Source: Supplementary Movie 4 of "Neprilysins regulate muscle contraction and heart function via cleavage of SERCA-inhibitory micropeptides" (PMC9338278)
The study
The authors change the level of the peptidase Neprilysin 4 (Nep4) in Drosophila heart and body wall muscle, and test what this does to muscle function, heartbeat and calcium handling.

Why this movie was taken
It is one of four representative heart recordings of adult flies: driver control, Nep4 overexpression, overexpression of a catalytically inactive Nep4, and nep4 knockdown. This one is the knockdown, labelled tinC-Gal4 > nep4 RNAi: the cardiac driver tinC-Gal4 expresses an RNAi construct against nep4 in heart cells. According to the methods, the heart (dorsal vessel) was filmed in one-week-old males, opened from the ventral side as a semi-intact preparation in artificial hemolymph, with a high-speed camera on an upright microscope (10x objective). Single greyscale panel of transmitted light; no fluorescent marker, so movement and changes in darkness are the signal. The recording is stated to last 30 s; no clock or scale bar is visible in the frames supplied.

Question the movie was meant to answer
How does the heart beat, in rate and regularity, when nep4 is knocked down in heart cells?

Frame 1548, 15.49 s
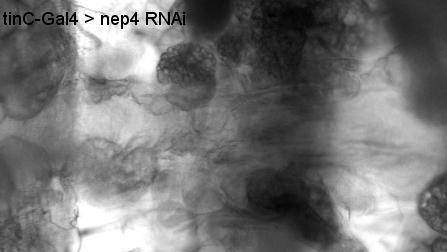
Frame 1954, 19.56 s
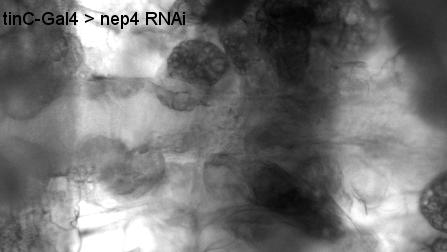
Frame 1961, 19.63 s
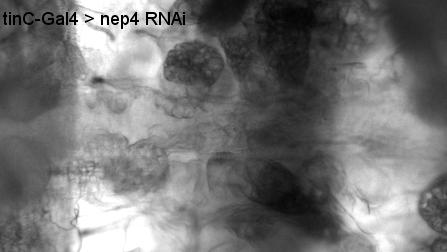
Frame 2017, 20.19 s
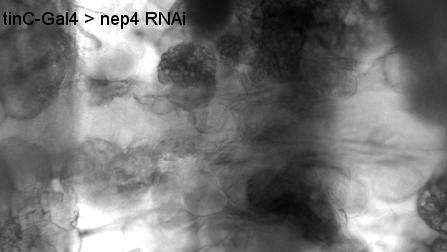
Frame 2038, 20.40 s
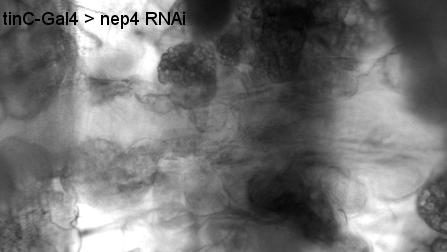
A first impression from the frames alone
Repeated slow undulations during the first arrest may be failed or blocked beats. The arrest from 15.15 to 19.6 s is not mechanically silent. The notes record several small wall shifts between 16.3 and 18.1 s, some narrowing the lumen by about a tenth, and the kymograph shows several dark undulations between about 16.4 and 19.3 s, very roughly one per second by eye. That is close to the 0.85-1.15 s intervals just before the arrest, so a pacemaker may still fire while the impulse fails to recruit this segment. The second arrest lacks these undulations, so the two stops may have different mechanisms (blocked conduction against silent initiation). Alary, ventral longitudinal or body muscle pulling on the heart is the main alternative.

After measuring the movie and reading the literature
Tissue tugging beside a paused fly heart
While this one fly heart paused for about four seconds, the slow flickers beside it came from the edge of a dark tissue mass moving in and out; nothing measured shows failed heartbeats, but what pulled the tissue and the heart wall was not tested.

The cause of this movement cannot be settled from the movie: there is no calcium, voltage or muscle label, and one control came out against my reading. What follows concerns one fly and one 4.4 s pause.

The first reader saw that the pause is not still and suggested that a pacemaker fires while the imaged segment fails to respond. The movement is real. Between beats at 15.18 and 19.56 s, the picture changes by more than in the second pause but less than in a beat. In 5 of 5 undulations, the dark kymograph stripe is the edge of an out-of-focus tissue mass sliding over the bright field.

The rhythm claimed is not there. Intervals shorten from 0.84 to 0.48 s, and autocorrelation is not significant, although the test caught only about 2 of 5 windows of real beats.

The heart wall does move: 4 of 5 undulations narrow the lumen, by 3.5 to 17%, one of which vanishes with a longer baseline. A sudden widening precedes narrowing in 28 of 35 beats and in none of 5 undulations. The edge moves mainly right in 31 of 35 beats and left in 5 of 5 undulations. These differences speak against ordinary beats in this segment; they do not exclude a block elsewhere.

I favour a pull by attached non-cardiac muscle. At 8.1-8.28 s, between two beats, the tissue moves as it does in 2 of 5 undulations, with similarity 0.80 and 0.78, which none of 143 other between-beat intervals reached. Edge and lumen width are also strongly coupled in the pause.

Three results go against this. The 8.3 s movement does not match the other 3 undulations. The lumen did not narrow then but kept widening, perhaps because it was still recovering from a beat. And all 8 excursions outside the pause come on or within 0.24 s before a beat, so they cannot be called independent of the heart. The wall also leads the mass by one sample. I therefore put extracardiac pulling at about 65%, a weak local wall contraction at 18% and blocked beats at 8%.

Movie 2, the only other with a pause, shows only a few irregular movements. The source paper reports the pause as a long heart period but not the undulations in the parts I read. The nearest known case is the burst of abdominal contractions in mosquitoes. A contrast between two kinds of arrest is not supported.

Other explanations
A. Failed or blocked beats at pacemaker rhythm, about 8%. For: 4 of 5 undulations narrow the lumen; first interval 0.84 s is near the preceding 0.9-1.14 s; excursions elsewhere come just before or on beats. Against: shortening intervals, no demonstrated rhythm, no widening jump in 5 of 5, edge direction opposite to 31 of 35 beats. A block elsewhere need not look like a beat here, so this is not excluded. B. Weak local contraction of the upper heart wall or its ventral longitudinal muscle, about 18%. For: 6 px (17%) narrowing at 17.22 s, width one sample ahead of the edge, and no narrowing in the similar 8.3 s pull. Against: pericardial cell x also leads by one sample and the fibre moves with the edge. C. Stage, focus or lamp artefact, about 3%: the lower-left seam moves under 1 px while the upper-right fibre moves 5-9 px. Remainder: mixed or unknown causes. D. Two arrest mechanisms: unsupported; one arrest of each sort, and both relax to about 43-44 px.

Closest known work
PMC9338278 (source, opened): the same arrest as a long heart period; no mention of the undulations in the parts read. Nearest other: PMC2944847 (opened, passages): mosquito ventral abdomen contracts in bursts of 2.83 s at 1.98 Hz, measured apart from the heartbeat; same: rhythmic non-cardiac abdominal movement; differs: intact mosquito, ventral muscles, linked to heart direction and not to arrest. PMC10822924 (opened, passages): alary muscles tie heart to exoskeleton; early studies found no consistent link with heart rate. PMC5363830 (opened, passages): crop contracts about 20 per minute, slower, and organs were removed here. Left as new: only an unexplained tissue movement in one arrest. No fly blocked-beat paper surfaced in 8 searches.

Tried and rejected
Repeated frames: none sampled. Whole-field drift: rejected by a nearly still seam. Periodicity: not significant but underpowered. Independence of excursions from beats: not established, 8 of 8 outside the arrest within 0.24 s before or on a beat. Lumen narrowing during the 8.3 s pull: absent. Registration on the heart's longitudinal lines jumped about 8 px at 24.3 s and was dropped. Dark-band landmark correlated poorly with the edge (at most 0.32). One mistyped paper id returned an unrelated editorial.

